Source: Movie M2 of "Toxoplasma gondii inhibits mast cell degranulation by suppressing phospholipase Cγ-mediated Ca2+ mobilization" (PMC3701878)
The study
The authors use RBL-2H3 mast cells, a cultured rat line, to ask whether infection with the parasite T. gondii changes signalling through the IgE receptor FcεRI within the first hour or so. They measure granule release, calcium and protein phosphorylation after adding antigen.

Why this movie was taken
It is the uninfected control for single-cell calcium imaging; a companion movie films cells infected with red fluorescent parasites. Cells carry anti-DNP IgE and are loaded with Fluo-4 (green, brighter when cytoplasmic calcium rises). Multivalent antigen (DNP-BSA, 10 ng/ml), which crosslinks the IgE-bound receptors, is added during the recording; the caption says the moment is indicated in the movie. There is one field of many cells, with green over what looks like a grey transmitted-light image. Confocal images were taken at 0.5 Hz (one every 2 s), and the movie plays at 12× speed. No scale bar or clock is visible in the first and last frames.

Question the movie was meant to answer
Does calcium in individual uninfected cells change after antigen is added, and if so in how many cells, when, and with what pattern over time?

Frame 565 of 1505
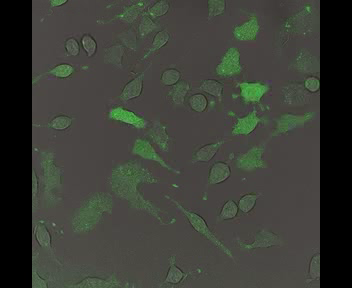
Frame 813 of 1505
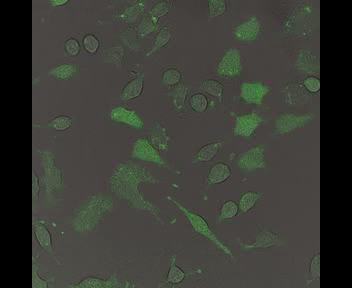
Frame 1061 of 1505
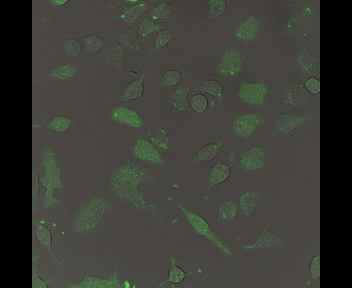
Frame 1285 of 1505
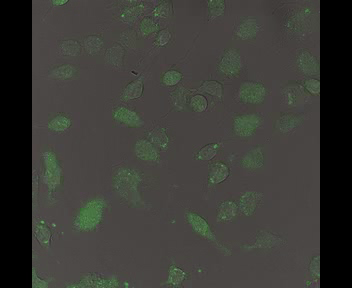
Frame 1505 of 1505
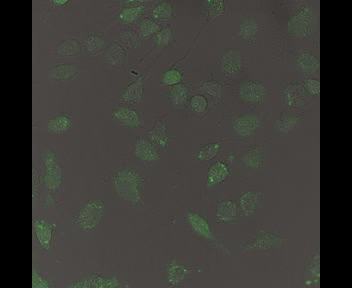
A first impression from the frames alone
Cells become jagged and ruffled before, or without, a visible calcium rise. The teardrop cell's neighbour develops a spiky, irregular margin by about frame 344 to 430 and keeps it. Its Fluo-4 stays low for minutes afterwards, and its only clear pulse comes after frame 1285. The lower spiny cell already has pointed extensions at frame 430 while still near baseline, about 15 frames (roughly 6 s) before the recruitment burst. The earlier notes treat ruffling and calcium as parts of one response. Here shape seems to lead calcium, so receptor crosslinking may reach the actin machinery at a lower threshold than store release. Many cells counted as non-responders may therefore have sensed antigen. Caveat: the focal plane seems to drift toward the glass around these frames, which could reveal existing spikes.

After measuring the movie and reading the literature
One mast cell roughens before its calcium pulse
In one uninfected mast cell out of eight that could be measured, the edge became jagged long before its only clear calcium pulse, but a second cell offered as an example had already fired a calcium spike, so a general rule that shape leads calcium is not shown.

The tests that would settle this, a vehicle control, held focus, an actin reporter and calcium buffering, cannot be run on these files. What can be tested gives a narrow result: one cell of the two named, and one of eight usable cells, roughened at both thresholds before its first clear calcium pulse.

When antigen links their IgE receptors, mast cells pulse calcium and ruffle. The first reader proposed that shape leads calcium. In the cell touching the teardrop, a smooth oval becomes angular from about frame 300 and carries projections by 421-456. Edge roughness about doubles (0.07 before antigen, 0.11 after 433, 0.13 at the end), sustained from 445 or 541 depending on threshold, later than claimed. Its clear calcium pulse is at 1318-1336. Dimming early images artificially does not reproduce the late roughness.

The second example fails. The lower spiny cell fired a nearly four-fold calcium spike at 316-331, before the extensions at 388-430. The stills given skip that spike. Pointed corners were visible even at 61-121.

Focus remains the main rival. A spot near the glass brightens at 409-433, as the projections appear, and is gone after 1249, when the neighbour is still rough. That argues against focus alone, but a second spot does not follow the same course. A simpler solidity measure, matched for the first spot, shows no difference at one threshold. My earlier use of the upper spiny cell as a focus control is withdrawn, because its outline could not be measured. Two lens-shaped cells roughened late at one threshold, with unresolved order, and the bar cell roughened together with its calcium rise.

In the infected-cell movie one cell shows faint nubs before its first pulse at 742, by eye, with definite spikes only afterwards; two neighbours show nothing comparable. The granule-release movie has no calcium dye.

The source paper mentions ruffling in that granule movie and counts calcium responders here; the passages and Figures 2 and 3 do not relate the two in time. Its 94% response rate leaves little room for many hidden non-responders. Early ruffling of antigen-stimulated RBL cells is already filmed (PMC9954420).

Seen: the order in one cell. Inferred: that antigen drove it. Untested: mechanism, and any lower threshold for actin than for calcium. I rate it a single-cell case of known ruffling.

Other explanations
1. Focal drift reveals existing spikes (about 30% for the neighbour; likely contributes to the lower spiny cell's changing corners). For: marker rises at 409-433 as spikes appear; corners and tails also show at 61-121. Against: neighbour stays rough after 1249; lensMid, in the same field, stays flat at 0.129-0.158. Not excluded: a second marker disagrees and other cells differ in height.
2. Calcium came first but was missed (about 15%). For: signal falls by more than half, dye is punctate, teardrop halo overlaps. Against: a 1.7-fold pulse at 1318 was readily detected.
3. Spontaneous movement or contact with the teardrop (about 5%). No vehicle control to exclude it.
For the lower spiny cell, calcium before the late extensions is seen directly.

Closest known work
Nearest opened: PMC9954420 (keyword passages). Same: live antigen-stimulated RBL cells form dorsal ruffles first, then spread; ruffling persists without GEF-H1. Differs: no calcium in the same cells in the passages read. What is left as new is only the per-cell order in one cell: roughening before its first clear calcium pulse. Also opened: PMC4307361, F-actin ruffling fixed at 30 min, calcium measured separately; PMC4133723, cytochalasin D used to prevent stimulated ruffling during PIP2-probe imaging; PMC6663088, states activated RBL cells become more ruffled. PMC3346949 was unavailable. Recalled, not checked: older RBL work reports ruffling with phorbol ester without a calcium rise.

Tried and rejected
Against my reading: the 19-cell test found sustained roughening at both thresholds in the neighbour only. At one threshold only, the bar cell roughened at 469 against calcium at 463, so together; lens2b at 1141 and lens2 at 1333, before their clear late pulses at about 1350 and 1475, but the automatic detector gave earlier calcium hits (313 and 145), so their order is unresolved. Eleven cells had too many rays at the limit. I withdraw the upper spiny cell's return to smoothness, used in my first draft as a focus control: its measure was invalid. The second focus marker did not follow the first. Solidity masks were threshold-dependent: the neighbour's values include 0.802 before antigen and 0.809 late at matched marker level, which shows no change. M3 annulus texture missed visible spikes, so it is not a valid null. Automatic event finder gave hits at compression blocks. Top late-firing cells look angular before their pulses by eye only. Frame-to-second conversion was not confirmed, so times are frames.

